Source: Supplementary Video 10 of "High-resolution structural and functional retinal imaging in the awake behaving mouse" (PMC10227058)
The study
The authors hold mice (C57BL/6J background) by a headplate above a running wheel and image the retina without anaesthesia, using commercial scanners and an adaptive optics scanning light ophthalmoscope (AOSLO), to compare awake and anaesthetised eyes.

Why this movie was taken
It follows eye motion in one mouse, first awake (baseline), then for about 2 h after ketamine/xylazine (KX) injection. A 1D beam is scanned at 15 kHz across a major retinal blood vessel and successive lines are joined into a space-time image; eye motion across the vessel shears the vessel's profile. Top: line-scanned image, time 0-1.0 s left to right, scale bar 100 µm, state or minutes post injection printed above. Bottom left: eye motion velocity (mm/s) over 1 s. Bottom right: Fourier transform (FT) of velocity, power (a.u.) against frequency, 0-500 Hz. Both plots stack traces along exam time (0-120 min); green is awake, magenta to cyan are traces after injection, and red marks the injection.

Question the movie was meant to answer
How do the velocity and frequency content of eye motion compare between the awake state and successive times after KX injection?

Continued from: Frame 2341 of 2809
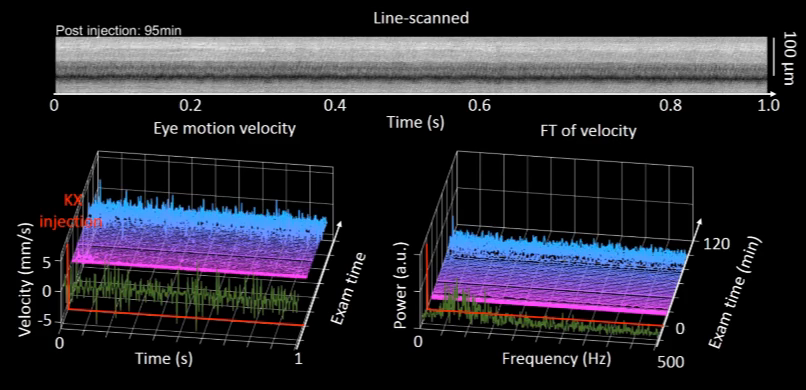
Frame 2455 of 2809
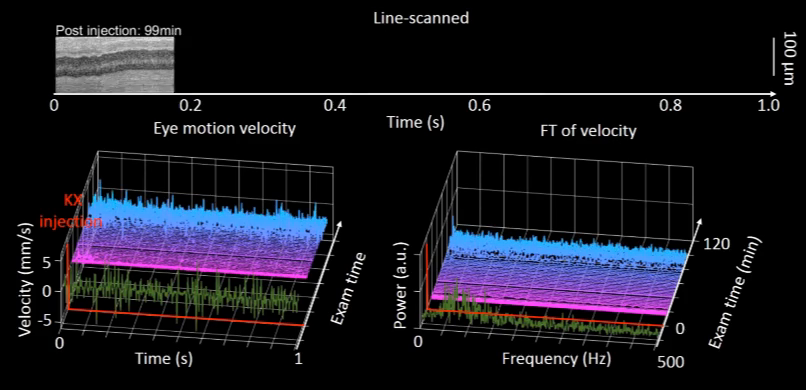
The mouse's eye motion now returns in stronger surges that start from near stillness, probably because motor circuits are switching on intermittently as ketamine/xylazine wears off. A second recording labelled 95 min contrasts with the quieter first one: small ripples begin near 0.4 s, then waves of about 20 µm appear late in the second. At 98 min the eye makes only small ripples for roughly two-thirds of a second before two swings of about 35 and 45 µm, little more than 0.1 s apart. Vessel and neighbouring tissue bend together, so the retina is moving.

The abrupt onset argues against a steady heartbeat. Grouped eye-muscle contractions fit, but head, jaw or whisker movements, or a stirring breath, could also shake the eye; mice recovering from this mixture show episodes of rapid, jerky head movement (PMC6145541). At 99 min the vessel moves about 20-25 µm in 0.1 s and then holds, perhaps a slow gaze shift, though little is drawn.

These displacements exceed the awake serrations of several micrometres, yet they are slower: the fastest 98 min return, about 45 µm in 30 ms, is near 1.5 mm/s, below awake peaks. The 98 min recording adds no trace to the velocity or frequency plots, so they cannot show these swings. Large movements have returned before full awake tremor.

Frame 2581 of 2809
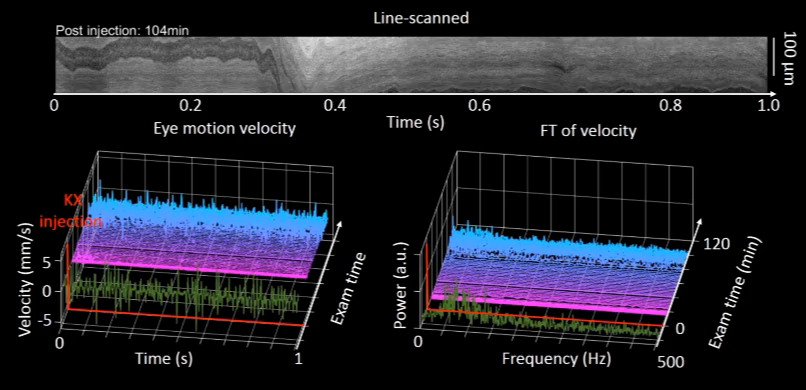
The mouse's eye now makes its largest movement since injection, probably because lightening anaesthesia again allows strong bursts of drive to the eye muscles. It first ripples through 99 min, which adds a low hump of power at roughly 30-90 Hz, weaker than awake. At 100 min it is nearly still, with only a fine shared jitter of about 1 µm, so strong activity remains intermittent. At 104 min, after an early dip, smaller waves and a brief bend, the vessel is swept more than 100 µm from about 0.3 s and leaves the scanned field within roughly 40 ms. The retina then reverses and drifts partway back over roughly 0.1 s, without restoring the vessel's original position.

A fast shift followed by a held offset resembles a small saccade with an overshoot more than the earlier out-and-back jerks. If ketamine still weakens the brainstem gaze-holding network, that could explain the drift back, but this is a guess. Eyeball retraction or a body twitch could also contribute.

The sweep moves at roughly 3 mm/s or more, comparable with awake velocities. Neither plot shows it, because no trace is added for the 104 min recording.

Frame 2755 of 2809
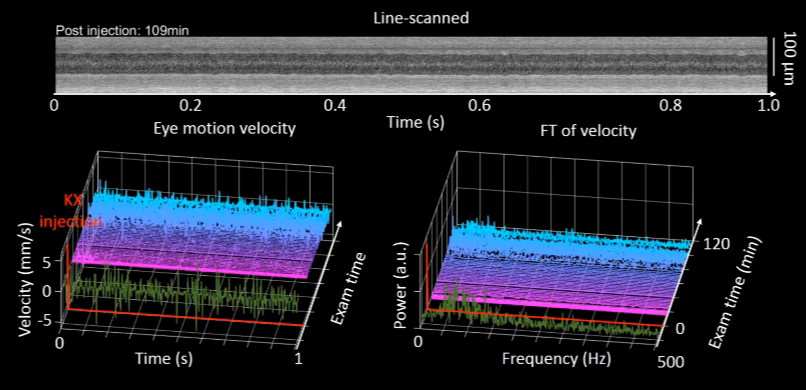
The mouse's eye shows its clearest return of fast motion in the spectrum, then falls nearly quiet again, so recovery from ketamine/xylazine is probably still intermittent. At 106 min the vessel edges are serrated by several micrometres throughout the second, with ripples every few tens of milliseconds, much as at 91 and 99 min. As that trace is added, a low hump of power appears below roughly 100 Hz. Motion at about 25-50 Hz is as strong as when awake, whereas motion in the 50-130 Hz tremor band reaches only about 40% of the awake amplitude. More continuous firing of eye-muscle motor units could explain this, though head or body muscle tremor would look similar. The vessel is also back in view after the 104 min sweep, through either gaze return or realignment.

At 108 min slower waves of about 20 µm carry vessel and tissue together, but this recording adds no trace to the plots. At 109 min both run nearly straight for the full second, with a fine shared jitter of about half a micrometre and a grainy, probably still perfused, blood column. Through this last completed recording, neither sustained tremor nor the full awake spectrum has returned.

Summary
The retina moves with the eye, so muscle activity that turns or shakes the eye carries an anchored vessel across the scanned line. While the mouse was awake, a continuous tremor of several micrometres shook the retina, with velocity swings approaching 5 mm/s. Extraocular motor-unit firing driven from the brainstem is the probable source, though head or body tremor remains possible. By 15 min after ketamine/xylazine the tremor was largely gone, and the eye stayed nearly still through 71 min, apart from gentle bends or drifts of up to about 5 µm. This fits suppressed motor drive.

At 73-75 min vessel and tissue began to jitter together by about half a micrometre, and from 77 min larger movements followed, so real retinal motion had returned. Recovery was intermittent: bursts, steps and drifts at 77-94 min, a quieter and a surging recording both labelled 95 min, swings of about 35-45 µm at 98 min, near-stillness at 100 min, and a sweep of over 100 µm at 104 min. Fast ripples appeared at 90-91, 99 and 106 min, and the eye was nearly quiet again at 109 min, though a fine jitter remained.

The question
The movie answers this partly. It clearly shows that awake velocity is high, with power concentrated at roughly 50-130 Hz, and that both collapse after injection (frames 127 to about 1660, 15-71 min; frames 637 and 1327 are typical). From 73-77 min (frames 1732-2755) velocity partly recovers: isolated spikes reach about 4 mm/s, near awake peaks, but the motion is mostly slower and irregular. Power rises modestly, at low frequencies and across the spectrum, with weak humps below about 100 Hz at 99 and 106 min. At 106 min motion near 25-50 Hz matches the awake amplitude, while the 50-130 Hz band reaches only about 40%. Full awake motion has not returned by 109 min.

The limits are one mouse, one awake second, no recordings before 15 min, motion along one axis, and tracking noise that probably inflates high-frequency power. The recordings at 81, 93, 98, 104 and 108 min, including the largest movements, add no trace to the velocity or frequency plots, so those plots under-represent recovery.

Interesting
First, the awake eye has a 50-130 Hz tremor resembling human ocular microtremor, which depends on eye-muscle innervation and slows under anaesthesia (PMC10471653). Another awake recording in this study shows a similar band over 10 h. I am confident of the motion, moderately of an eye-muscle origin. Eye-muscle electromyography with a headplate accelerometer, or local neuromuscular block, would separate eye from body tremor.

Second, recovery was staged: sub-micrometre jitter at 73-75 min, larger movements from 77 min, then ripples near 25-50 Hz at awake strength, with 50-130 Hz tremor still incomplete. Motion began near the time C57BL/6 mice first move after a single dose, about 77-84 min (PMC6145541). Phasic drive may recover before tonic motor-unit firing. I am confident of the order in this mouse, but not of the mechanism. Long continuous recordings with electromyography, brain activity and whisker video, plus atipamezole to reverse xylazine, could test it.

Third, the retina still bent or drifted by about 2-5 µm over tenths of a second in some anaesthetised recordings (17, 18, 23, 45 and 51 min). At 17 and 51 min the bends recurred roughly every 0.3 s, which could be breathing or heartbeat; at 23 and 45 min slow gaze drift fits better. Mice under this mixture breathe about 150 times a minute, so catching different breath phases does not explain the quiet samples. Confidence is low. Simultaneous respiration and electrocardiogram recording over tens of seconds would show whether the bends follow breaths or heartbeats.

